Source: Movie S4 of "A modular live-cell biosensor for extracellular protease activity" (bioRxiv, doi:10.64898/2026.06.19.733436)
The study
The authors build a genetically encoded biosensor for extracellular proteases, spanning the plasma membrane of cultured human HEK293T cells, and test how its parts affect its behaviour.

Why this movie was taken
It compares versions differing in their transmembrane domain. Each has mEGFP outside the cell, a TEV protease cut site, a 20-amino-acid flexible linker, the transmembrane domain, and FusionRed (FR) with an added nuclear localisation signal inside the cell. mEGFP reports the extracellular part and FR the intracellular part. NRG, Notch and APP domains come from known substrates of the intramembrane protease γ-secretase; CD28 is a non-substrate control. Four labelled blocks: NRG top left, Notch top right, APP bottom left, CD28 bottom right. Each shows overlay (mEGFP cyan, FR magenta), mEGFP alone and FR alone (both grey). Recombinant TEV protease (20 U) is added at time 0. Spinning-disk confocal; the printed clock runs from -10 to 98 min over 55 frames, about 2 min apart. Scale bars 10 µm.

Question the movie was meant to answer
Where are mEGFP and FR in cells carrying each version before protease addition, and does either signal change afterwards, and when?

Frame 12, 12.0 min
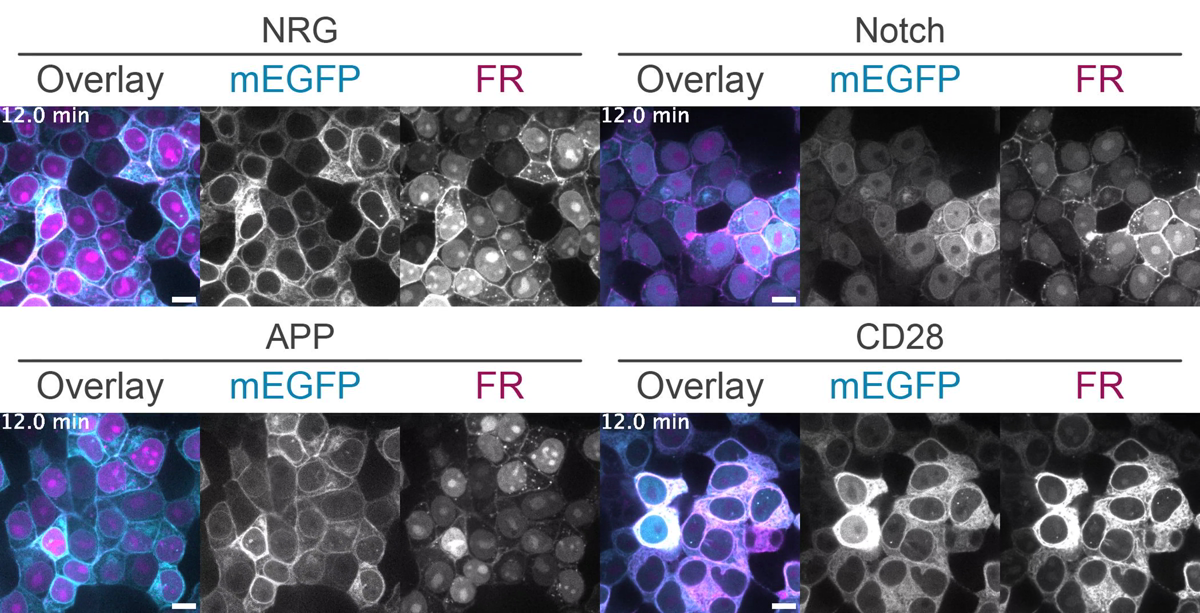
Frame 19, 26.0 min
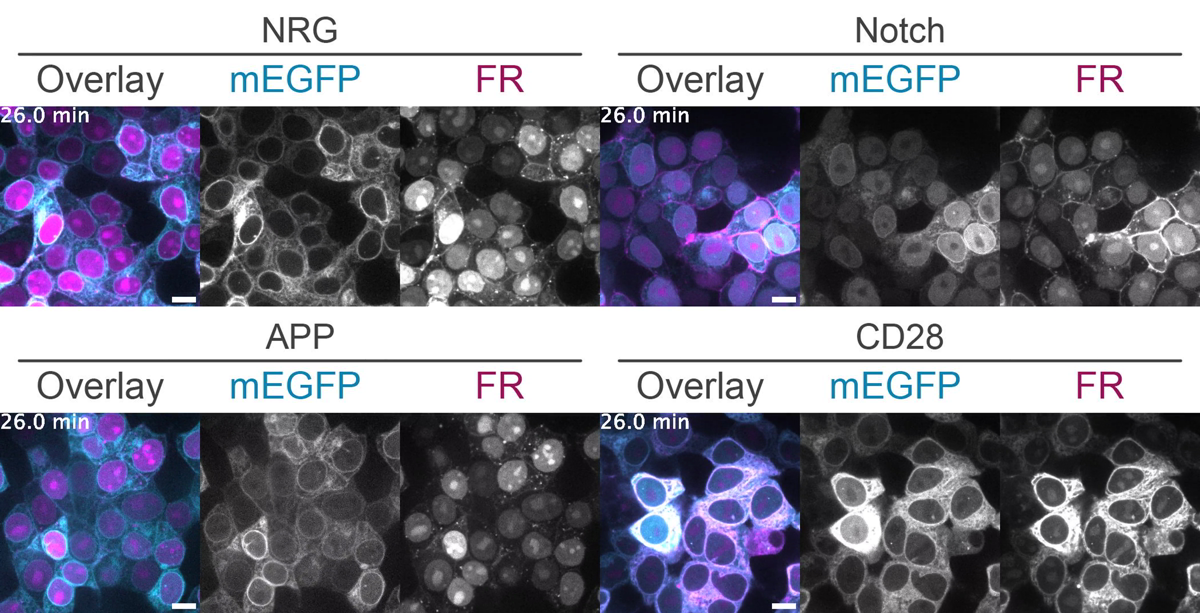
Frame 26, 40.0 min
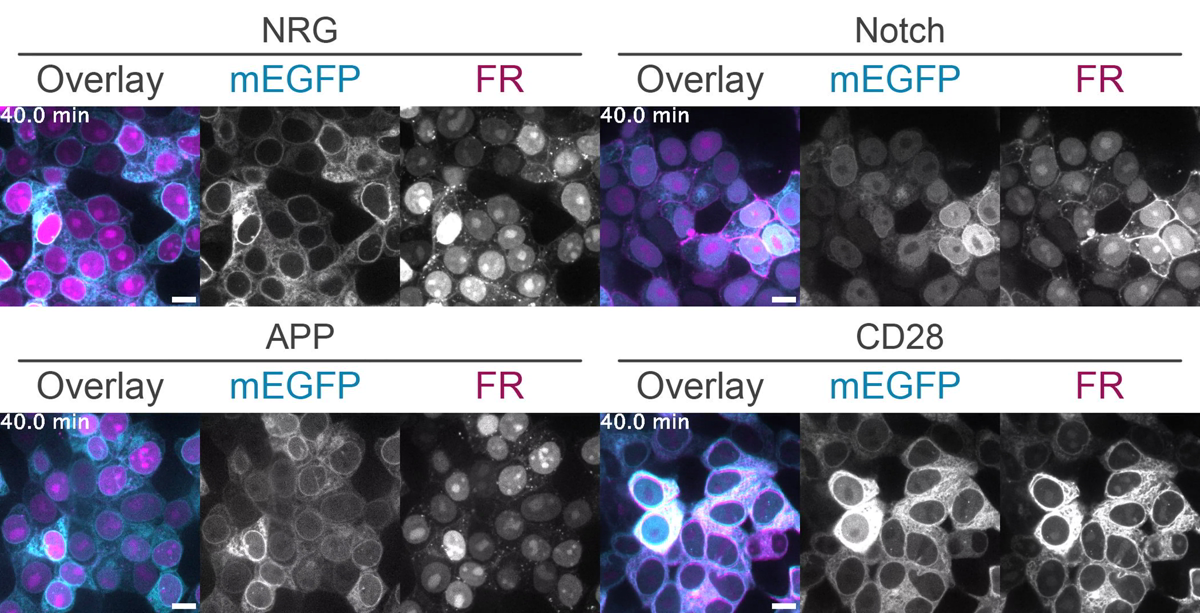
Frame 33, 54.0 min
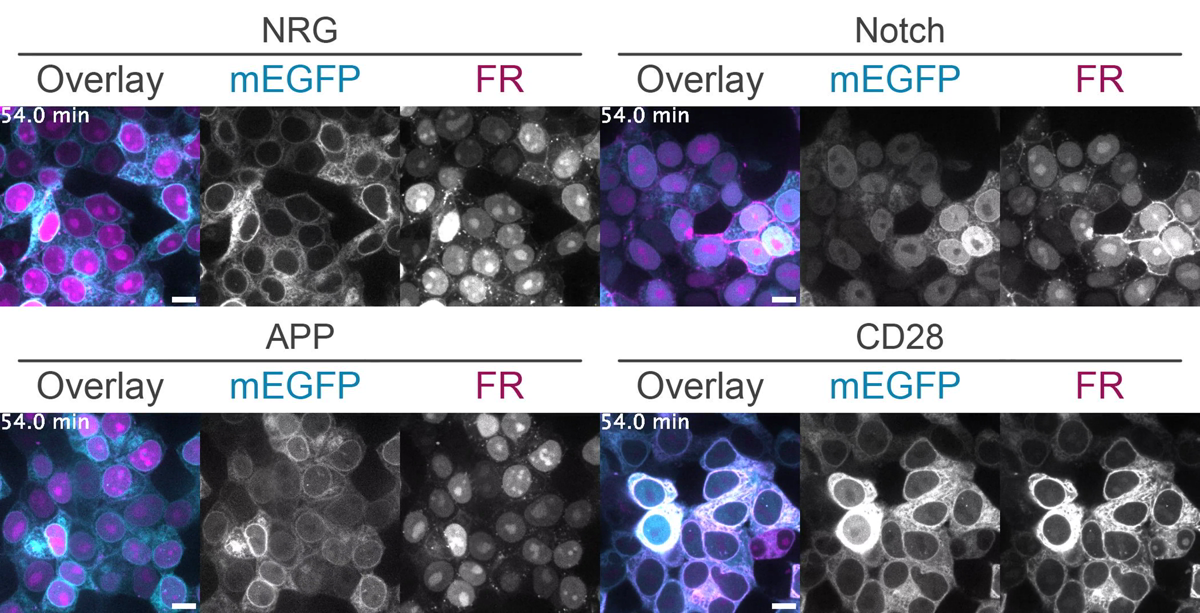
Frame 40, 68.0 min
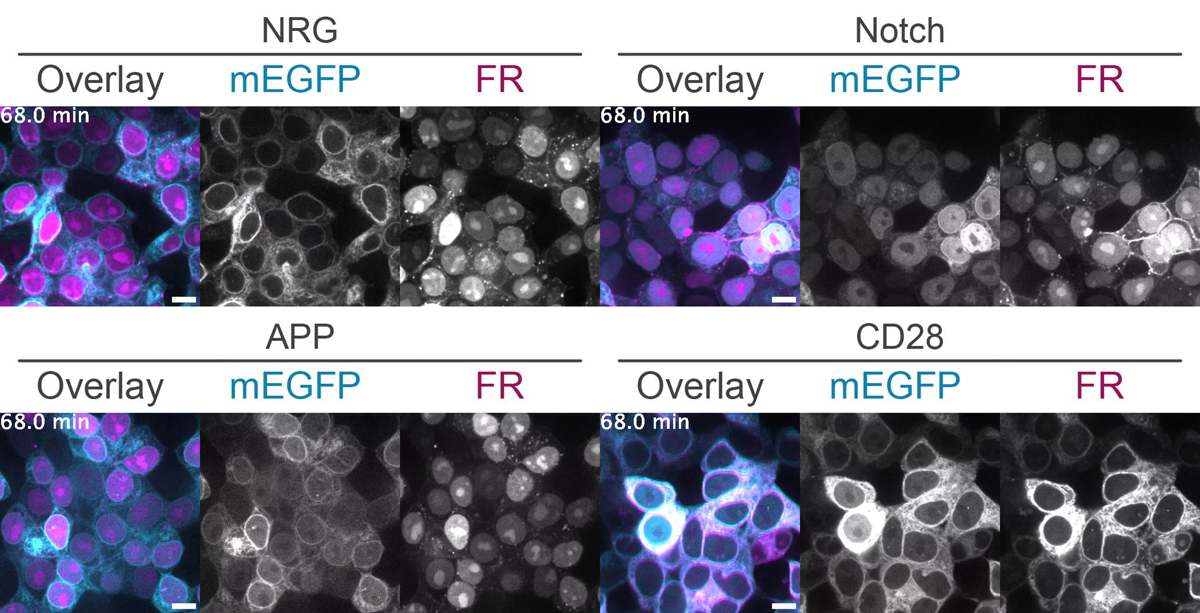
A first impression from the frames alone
The two cuts separate in time: mEGFP leaves Notch borders by about 12 min, but FR stays on them to the end. Seen: sharp FR borders without matching mEGFP persist for over 80 min, while nuclear FR creeps up and nuclear mEGFP stays flat. NRG and APP borders lose most FR within minutes to tens of minutes. Inference: shed stubs accumulate because the second cut is slow, saturated at high expression, or lacks enzyme access. Dimmer Notch cells clear their border FR sooner, which favours saturation or an expression effect over a fixed slow rate of the Notch domain.

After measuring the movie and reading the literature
Notch sensor stubs linger after outer cut
When a protease cuts the outer green tag off a sensor built on the Notch membrane segment, the inner red part stays on many cell edges for tens of minutes before fading while nuclear red slowly rises; the authors already plot this delay, and whether bright cells are slower because their enzyme is saturated remains unproven.

The decisive tests for cause, a gamma-secretase inhibitor or a stub blot on the Notch version, were not done and cannot be done from this movie. What follows on mechanism is inference.

The sensor is cut twice. Added TEV protease should remove outer mEGFP; gamma-secretase, inside the membrane, should then free FR for the nucleus. The first reader saw mEGFP leave Notch borders while FR stayed.

That separation is seen. At 18 min, 27 of 60 Notch border segments keep over half their FR while losing most mEGFP, against 6 of 77 for NRG, 15 of 80 for APP and 1 of 66 for CD28; NRG with gamma-secretase blocked gives 22 of 56 and 32 of 57. In the bright cluster 6 of 15 segments meet both conditions at 18 min, 8 at 40 and only 3 at 96. Its median FR is 0.99 at 18, 0.73 at 54 and 0.44 at 96 min. So FR lingers for tens of minutes rather than staying to the end. Late values are weak evidence: a stricter score falls faster, the off-border floor rises, and after 26 min the counts no longer separate Notch from APP. Meanwhile nuclear FR rises, 1.2 to 1.6 fold in 12 of 17 nuclei, with mEGFP flat in 14. Slow second cutting of shed stubs is the best reading.

It is already in the source paper. Fig. S4b plots slow FR membrane loss and late nuclear gain for Notch over three experiments, and Fig. 1i gives 50-min values. Fig. 2f shows full FR retention under inhibitors. The text calls Notch cleavage weak or nonexistent; the curves look weak rather than absent.

The extra inference, that dim cells clear sooner because bright cells saturate the enzyme, is unproven. For it: cluster borders retain 0.89 against 0.53 elsewhere at 26 min (p=0.03), or 0.72 against 0.25 after floor subtraction (p=0.001). Against it: the other five times are not significant, retention does not rank with starting FR, the unclipped cluster segments give p=0.31, an earlier tracker showed the opposite trend, nuclear gain does not follow brightness, and bright NRG borders are not slower. All bright Notch data come from one cluster, so segments are not independent. Resupply from internal pools is an untested alternative.

Among opened papers, PMC9931712 shows that membrane-segment sequence sets cutting, and PMC3316526 describes saturation by C99 in isolated membranes; neither measures a Notch stub in live cells. What remains new is a hint, not a finding. Measuring stub lifetime per cell in the unscaled data, with an inhibitor arm, would settle it.

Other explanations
1. Enzyme saturation in bright cells. For: cluster 0.89 against rest 0.53 at 26 min (p=0.03); 0.72 against 0.25 after floor subtraction (p=0.001). Against: other five times not significant; no rank correlation; unclipped cluster p=0.31; relative nuclear gain does not follow brightness (rho 0.25, p=0.33); one cluster of a few cells; bright NRG borders keep no more FR than dim ones. About 25%; needs single-cell unscaled data and an enzyme-level test.
2. Resupply of new sensor from internal pools in bright cells, cut on arrival. For: strong internal signal before TEV. Not tested. About 20%, can coexist.
3. Intact sensor at the borders. Against: median cluster mEGFP 0.10-0.16 at 18-54 min; but 4-6 of 15 segments keep mEGFP above 0.4 at some times, partly nuclear rims or internal pool. Below 10%.
4. Detection loss of dim borders next to brightening nuclei. For: strict and lenient scores disagree most there, and the placebo floor rises. Against as the whole story: dim borders hold in DAPT and CompE, where nuclei do not brighten, so this control is incomplete. Contributes to the dim/bright comparison.
5. Bleaching or focus: cannot move the two tags apart in one block only; below 5%.
6. Nuclear FR gain from FR maturation or new mis-inserted sensor: flat nuclear mEGFP argues against, not excluded; about 15%.

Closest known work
Nearest: the source preprint (10.64898/2026.06.19.733436, opened). Same result at population level; left as new is only an unproven split by brightness.
PMC9931712 (opened): TMD sequence and flexibility set gamma-secretase cutting; cites that Notch1 V1744 changes impair it. Differs: APP/poly-Leu hybrids and blots, no live stub kinetics.
PMC3316526 (opened): gamma-secretase in isolated membranes is gradually saturated by C99, and NotchdeltaE can activate or inhibit C99 cutting. Same: saturation idea. Differs: APP substrate, no cells, no surface stubs.
PMC2637266 (title and opening only): APP against Notch cleavage under inhibitors.
PMC6586460 (title and opening only): synthetic Notch shedding assay.

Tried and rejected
First tracker with minimum-flank contrast: positive noise floor and jumps to nuclear edges; its brightness correlation was negative in NRG, APP and, from 54 min, Notch (-0.36, p=0.004), that is, against saturation; not relied on. Strict score: loses even PBS and DAPT borders late. Flow-guided score relied on up to about 26-54 min in the bright cluster; its placebo floor makes late dim values unusable. Nuclear gain against brightness: rho 0.25, p=0.33. Not possible here: inhibitor on Notch, stub blot, surface mEGFP stain, unscaled data. Movie S3 not measured. Searches found no matching live measurement.

